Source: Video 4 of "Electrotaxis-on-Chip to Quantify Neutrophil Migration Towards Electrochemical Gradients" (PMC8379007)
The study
The authors built a microfluidic chip with embedded electrodes, in which a central cell-loading chamber connects through narrow channels (10 × 10 µm) to four side reservoirs. They use it to test how neutrophil-like cells respond to DC electric fields and chemoattractants, alone or combined. The cells are dHL-60: human promyelocytic leukaemia HL-60 cells differentiated with DMSO.

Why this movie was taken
It is the condition in which the chemical gradient and the electric field are parallel. fMLP (10 nM, a mimic of bacterial peptides) was loaded in the cathode reservoir, and 600 mV was applied. The label in the top chamber gives this treatment; a printed arrow points up from anode ("Annode") to cathode and marks the field axis. The bottom chamber is presumably the cell-loading chamber, but it is not labelled. Channels were fibronectin-coated. Bright-field, 10x objective, no fluorescent marker; one frame every 6 min for 8 h. Scale bar 100 µm.

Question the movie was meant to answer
With fMLP and the electric field applied along the same axis, do the cells move through the channels, in which direction, and how many?

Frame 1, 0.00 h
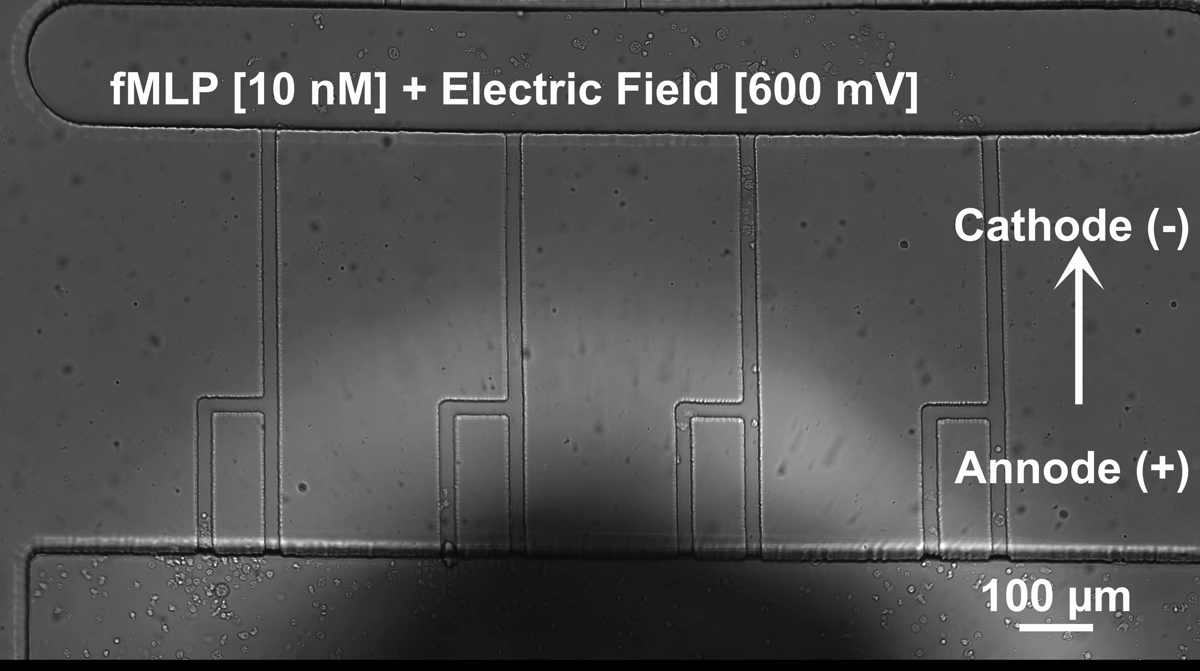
The cells are dHL-60s, neutrophil-like cells that crawl by pushing an actin-rich front forward while myosin II contracts the rear. In other work, fMLP binds the formyl peptide receptor FPR1, and Gi signalling through PI3K and Rac places the front up-gradient. An electric field also polarises PI3K signalling at the leading edge of neutrophil-like HL-60 cells (PMC6036678); how they sense the field is less settled. Here both cues should draw cells from the lower chamber, presumably the loading side, toward the cathode reservoir. By the scale bar each channel is about 20 µm wide, more than most of these cells, so travellers need not squeeze between the side walls (the stated 10 µm may hold for the height). Straight and bent entrances merge into one channel.

Most visible cells are still in the lower chamber, many rounded and clustered near the channel mouths. The shadow over its middle could hide others. A few cells already occupy the side branches, including a small group just inside the leftmost one, and rounded cells pack about 90 µm of the third channel near the reservoir. Cells are also present in the cathode reservoir. These may have arrived during loading or migrated before recording, so they set the baseline for later counts. One frame cannot show direction or speed.

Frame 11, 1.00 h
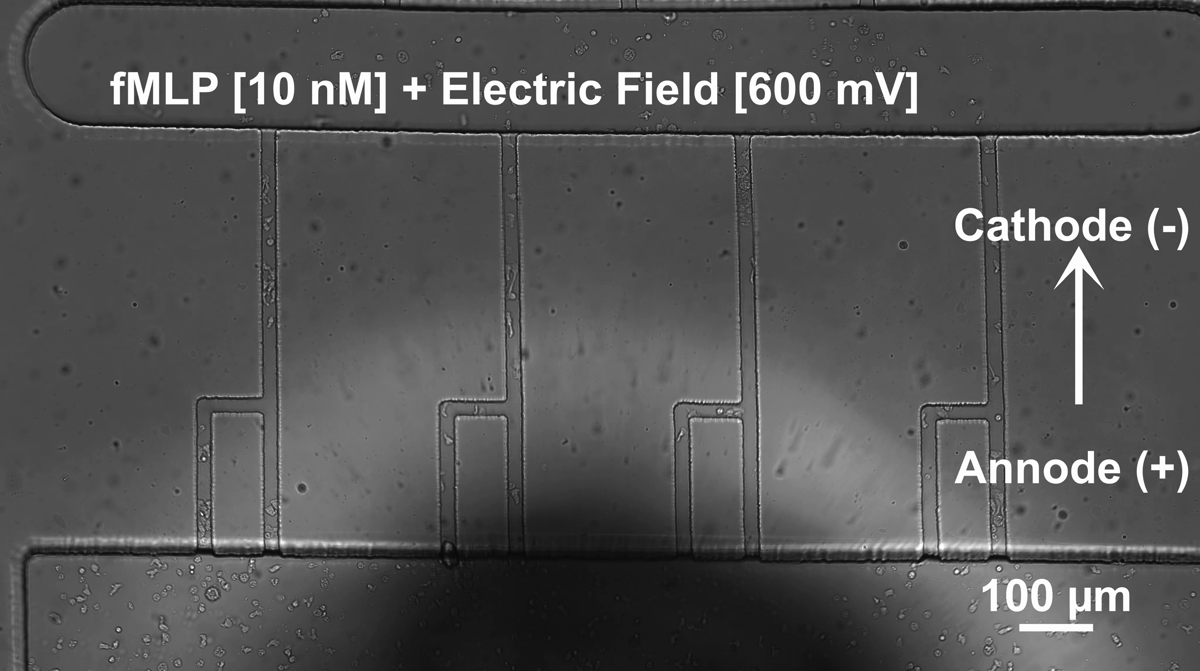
The dHL-60s have polarised and begun crawling toward the cathode reservoir, up the intended fMLP gradient and along the field. In the leftmost channel a group from the side branch rounds the bend and fills the cross-arm by about 0.6 h, and its leaders are near the reservoir end by 1.00 h. In the second channel, cells first seen low in the side branch and straight entrance are followed by others at the bend, past the junction and well up the shared channel. Both routes are used. One cell spanning the third channel, if it is the same individual, advances about 11 µm/min, typical of neutrophil-like crawling elsewhere.

Many travellers are now elongated, and some hug a wall with room beside them, probably with actin-driven fronts and contractile rears on fibronectin. Their varied shapes favour crawling over passive drift, as do the rounded cells packed high in the third channel, which barely advance. Arrivals cannot yet be told from the baseline, nor can the two cues' contributions be separated.

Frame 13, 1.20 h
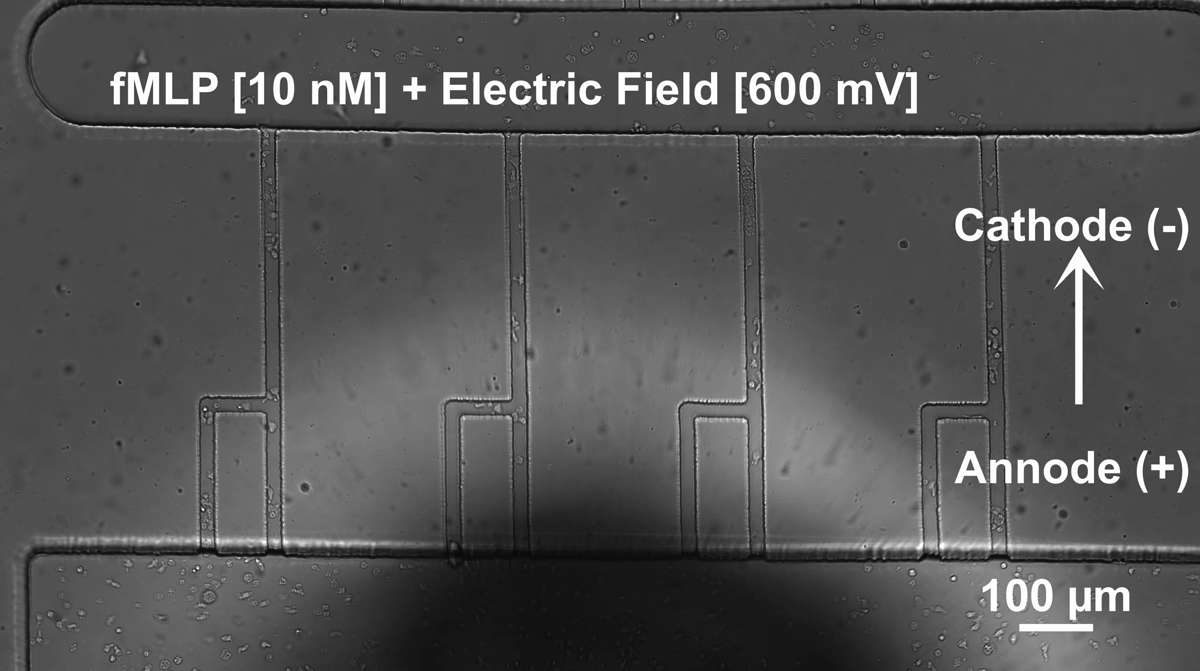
The dHL-60s keep crawling toward the cathode and fMLP source, and groups from the branched entrances now feed into the shared channels. In the third channel, cells in the bent branch at 1.00 h reach the junction within about 6 min. By 1.20 h several extend in a file just beyond it, leaving the branch almost empty. If these are the same cells, their speed is roughly 5–15 µm/min. In the fourth channel, a group from the straight entrance also passes its junction, while a new cell climbs the side branch, so recruitment from below continues.

A rounded body near the mouth of the fourth straight entrance hardly moves as others pass it, which again argues against bulk flow carrying everything. The travellers turn the corner and continue up the channel, probably by repositioning actin protrusions along the locally open path. Their grouping may reflect staggered entry; neutrophils elsewhere also recruit one another with LTB4, untested here.

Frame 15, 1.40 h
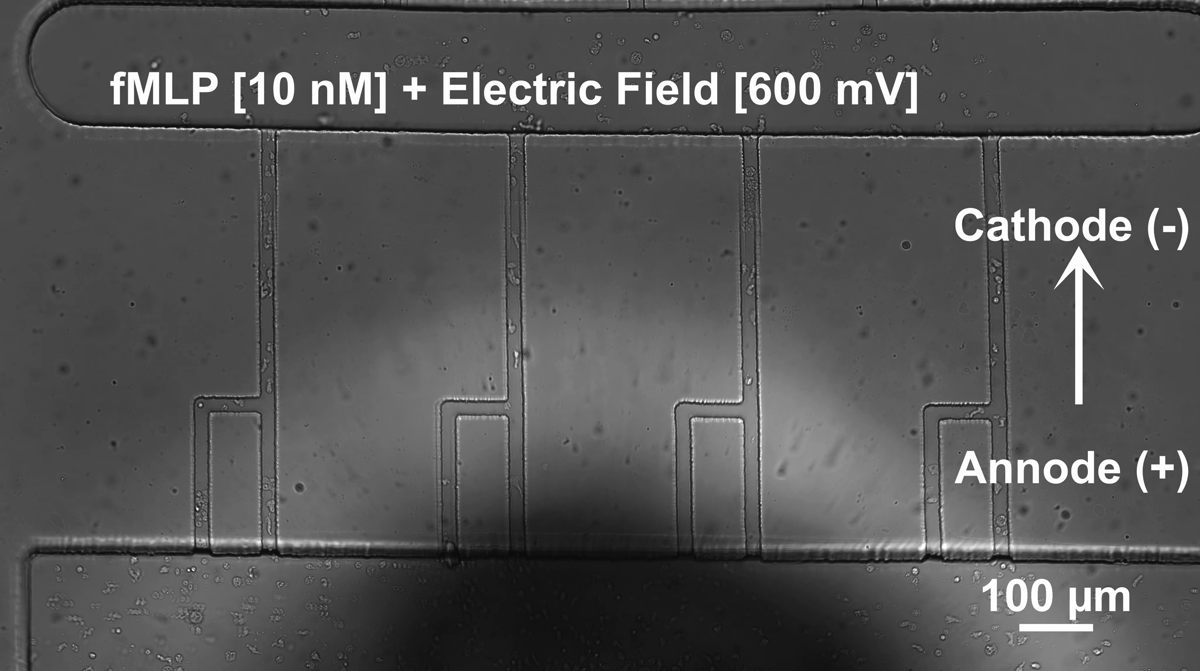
The dHL-60s keep moving up-gradient and cathodeward, with the leftmost channel now the clearest example. Cells at its junction and in the cross-arm at 1.20 h have apparently moved into the shared channel, leading a staggered file of elongated bodies. If identities hold, they cover roughly 50–100 µm per 6 min, about 8–16 µm/min, consistent with earlier estimates. New cells have entered the straight entrance below, so recruitment continues.

Cells also cross the arm perpendicular to the printed axis. Current and diffusing fMLP should both follow the fluid path, so each cue probably turns the corner too, though both should be weaker along the longer bent route.

A rounded cluster low in the leftmost side branch stays put while others pass through. These cells probably failed to polarise or adhere productively, perhaps through incomplete differentiation or low FPR1; damage is another possibility. Arrivals in the reservoir still cannot be counted against the baseline.

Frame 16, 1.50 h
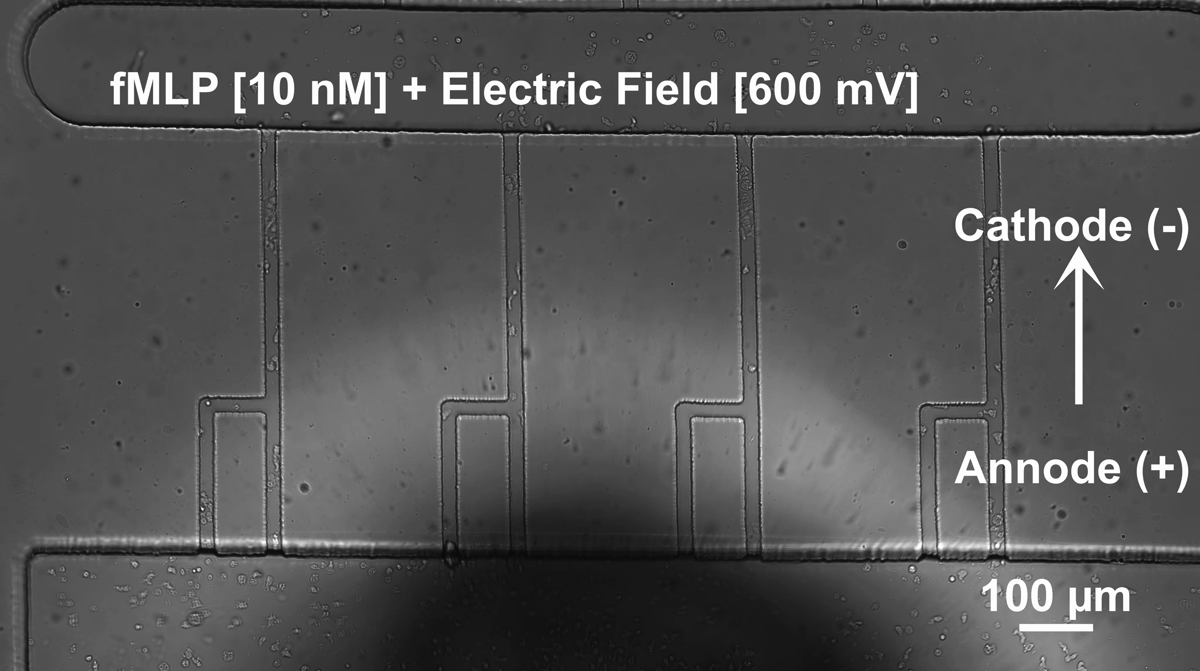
The dHL-60s keep crawling toward the cathode and fMLP source, and the leftmost straight entrance now shows fast and slow cells side by side. Two elongated cells low in that entrance at 1.40 h have apparently overtaken a rounded pair and stretch out just above it, a gain of about 70–85 µm or 12–14 µm/min if identities hold. The rounded pair hardly moves, and another cell has entered behind. Cells ahead in the shared channel have also advanced, and the cross-arm has largely emptied into it. Spacing within the file changes as cells move, as expected if each cell cycles its own actin protrusion and rear contraction.

The rounded cluster low in the side branch and the bright round body at its bend stay in place, so poorly motile cells persist beside active migrants. A small body on the branch wall above the cluster may be a cell that passed or left it, but six-minute sampling cannot decide. Continued entry suggests the directional cue still reaches the loading side; which cue dominates remains unresolved.

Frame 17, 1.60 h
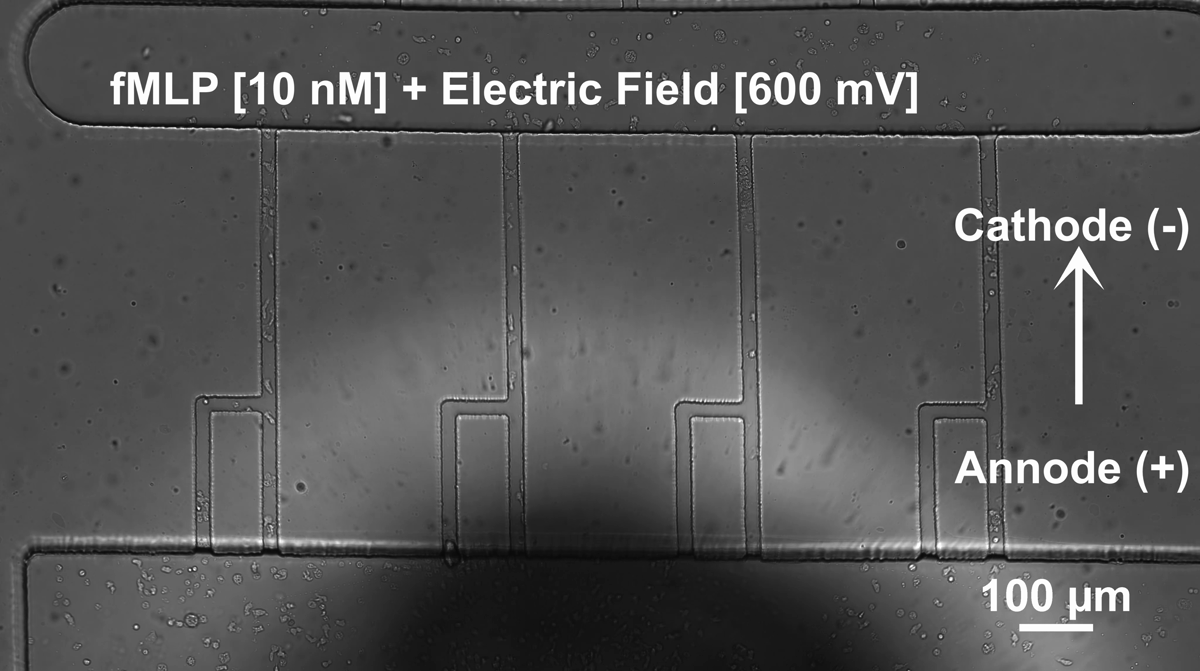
The dHL-60s keep travelling toward the cathode and the fMLP source, and in the fourth channel both entrances have now fed into the shared channel. The cells at its junction at 1.50 h, with one just below, have apparently become a compact group above it, a gain of about 30–60 µm (5–10 µm/min). A cell near the bend and one in the cross-arm have left, leaving that detour almost empty. No new cell replaces them, so entry by this route has paused for now.

The large round cell low in the straight entrance barely moves, and a bright round one below it shifts under 10 µm. An elongated body on the wall has probably passed them. Cells in the same entrance should meet nearly the same cues, so the difference more likely lies in their polarity or adhesion. Farther up, the earlier compact file has loosened, and a rounded member seems to lag, consistent with individual crawling. The two cues remain inseparable.

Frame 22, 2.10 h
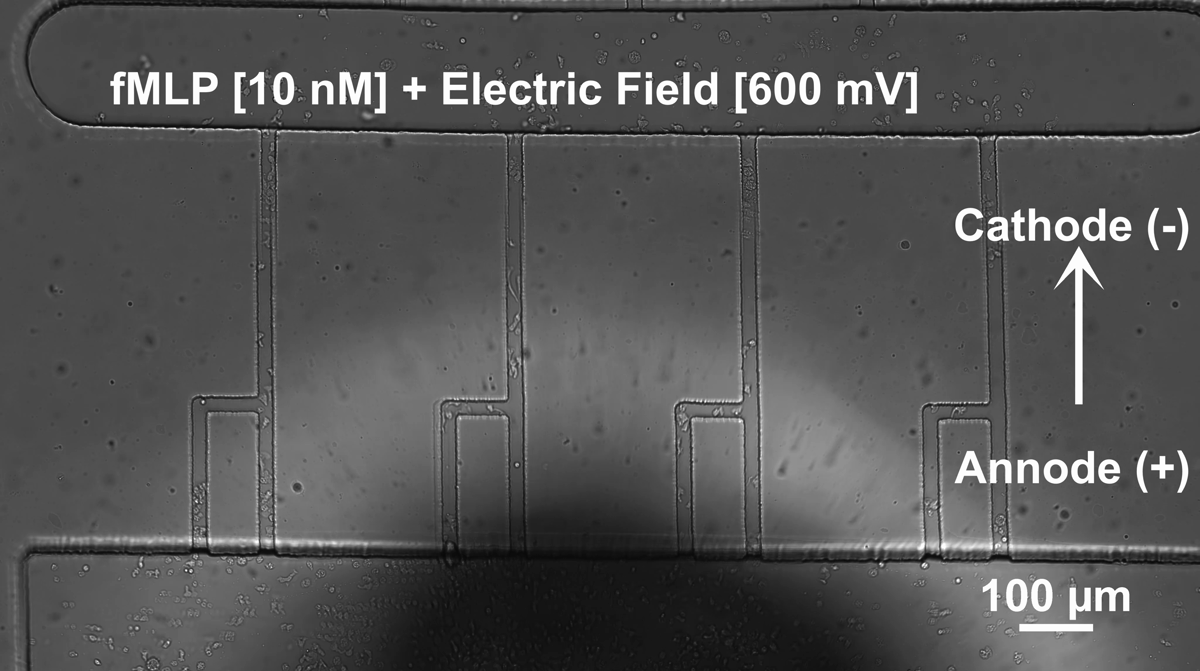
The dHL-60s reach the cathode-directed channels in successive groups, and the bent routes are recruiting again. In the fourth channel, the earlier file advances up the shared channel and leaves the stretch above the junction nearly empty. The pause in its side branch ends at 1.80 h, when an elongated cell appears low inside. Others follow, and by 2.10 h the leaders have turned into the cross-arm, at roughly 5–13 µm/min if identities hold. Cells also fill the third channel's detour by 2.00 h, and one has apparently passed its junction by 2.10 h.

Even if the cues are weaker along the longer path, they evidently still support directed crawling there. The large round cell in the fourth straight entrance remains in place, possibly crowding that route and favouring the detour, although chance entry could explain the same pattern. In the third shared channel, a rounded cell gains little ground, so poor motility persists there too. Chemotactic and electrical guidance remain inseparable.

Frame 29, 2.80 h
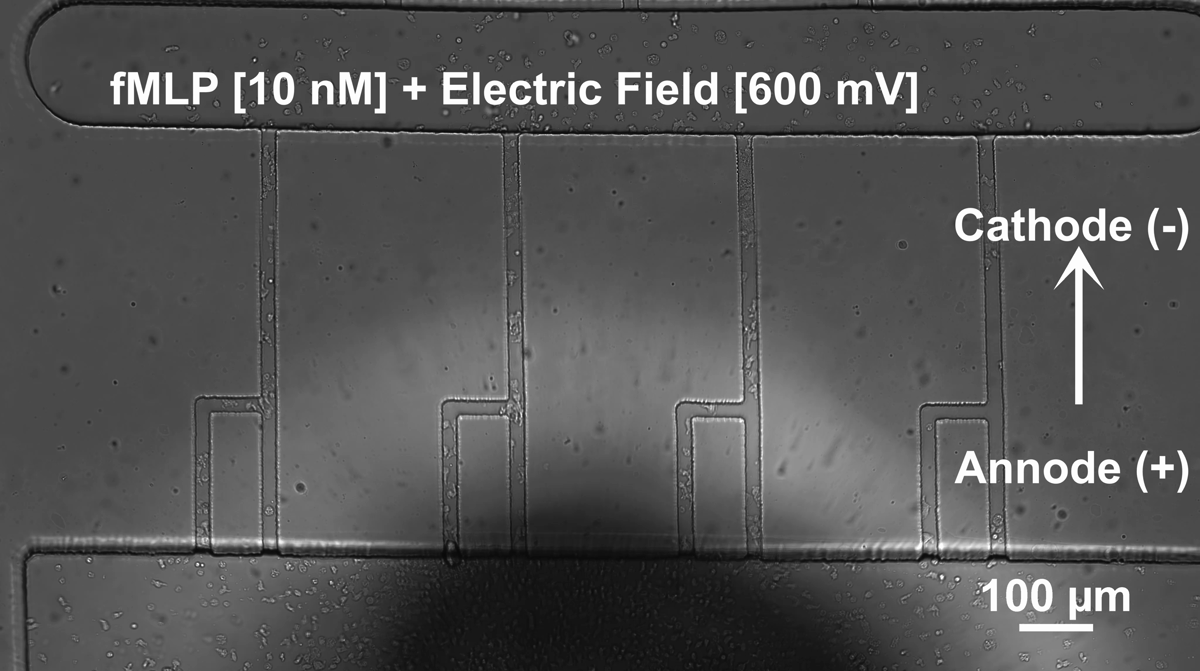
The dHL-60s now travel cathodeward and up-gradient in repeated pulses, best seen in the two middle channels. In the third, a group filling the cross-arm at 2.20 h has largely passed the junction by 2.40 h. A second group reaches the bend at 2.60 h, gathers at the junction at 2.70 h and has moved on by 2.80 h, with more cells climbing behind. In the second, cells from the straight entrance crowd the junction at 2.80 h, at up to about 15 µm/min if identities hold. Merging does not jam the route, but cells now pack the last stretch before the reservoir in both channels, so exit or slowing there probably limits traffic more than the junctions do. Even so the visible reservoir population rises, from roughly 40 to 65 cells in its unlabelled part.

A bright round body in the second straight entrance pauses until crawling cells reach it, then climbs past the junction in uneven steps of about 3–11 µm/min. Neighbours are probably pushing or towing it, though late polarisation is possible. Roundness alone therefore does not mark a stationary cell. The rounded cluster in the leftmost side branch has likewise climbed about 50 µm by 2.60 h, near 1.6 µm/min, so its members are slow rather than fixed.

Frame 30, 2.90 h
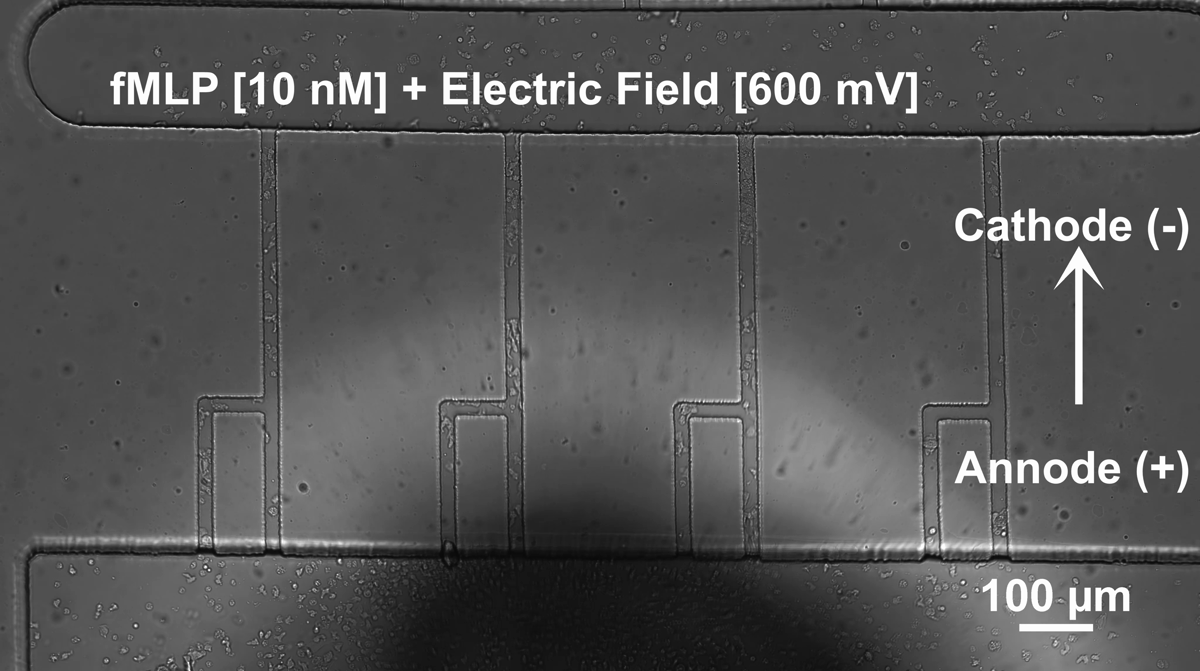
The dHL-60s clear the second channel's junction and continue cathodeward and up-gradient, so merging again slows them only briefly. The crowd there at 2.80 h has become a stretched file of elongated cells in the shared channel, apparently 60–80 µm farther on (about 10–13 µm/min, assuming the dense group ahead moved on rather than stayed). Behind them, the second detour's cells round the bend and line up along the cross-arm, leaving its lower branch nearly empty. That wave has passed, with no comparable group entering behind.

In the third channel, the cross-arm cell reaches the junction at about 8 µm/min and a new group gathers at the bend, while several elongated cells crowd the foot of the straight entrance. Recruitment is therefore patchy between mouths, probably reflecting local cell supply or cell-to-cell signalling rather than loss of the cues. Next to the reservoir, the pack of cells present in that channel since the start now spans about 130 µm and gains little ground, so followers must pass it or join it.

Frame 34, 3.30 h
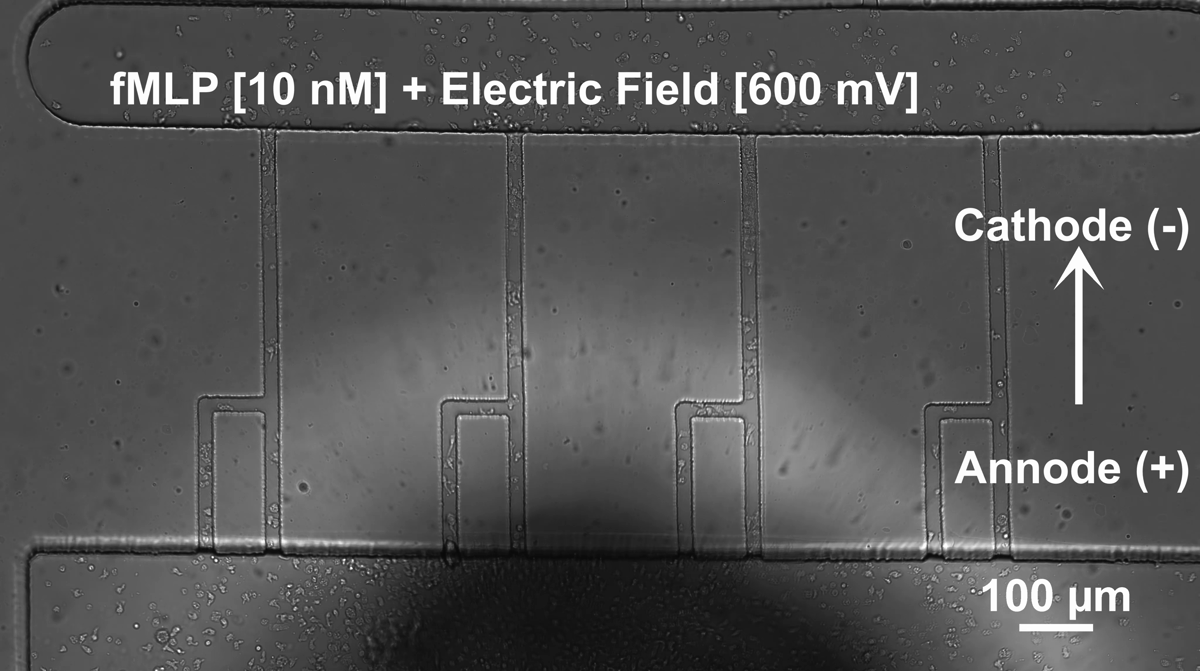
The dHL-60s continue their pulsed travel toward the cathode and the fMLP source, and in the third channel two routes now deliver overlapping waves. The group at its bend at 2.90 h fills the cross-arm by 3.00 h, apparently joins cells from the straight entrance above the junction by 3.10 h, and climbs another 60–80 µm by 3.20 h, or 10–13 µm/min if identities hold. A second group repeats the sequence and occupies the cross-arm at 3.30 h, while more cells enter the straight route. Each cell probably renews its own polarity, with neighbour attraction a possible reason for the bunching.

Recruitment also resumes in the fourth detour, where elongated cells enter from 3.10 h on, and the second detour holds new cells, so its lull was temporary. Two bright, rounded bodies climb the fourth detour about 40–45 µm between 3.00 and 3.10 h without visible elongation; they may be weakly spread crawlers, but passive carriage cannot be excluded for them.

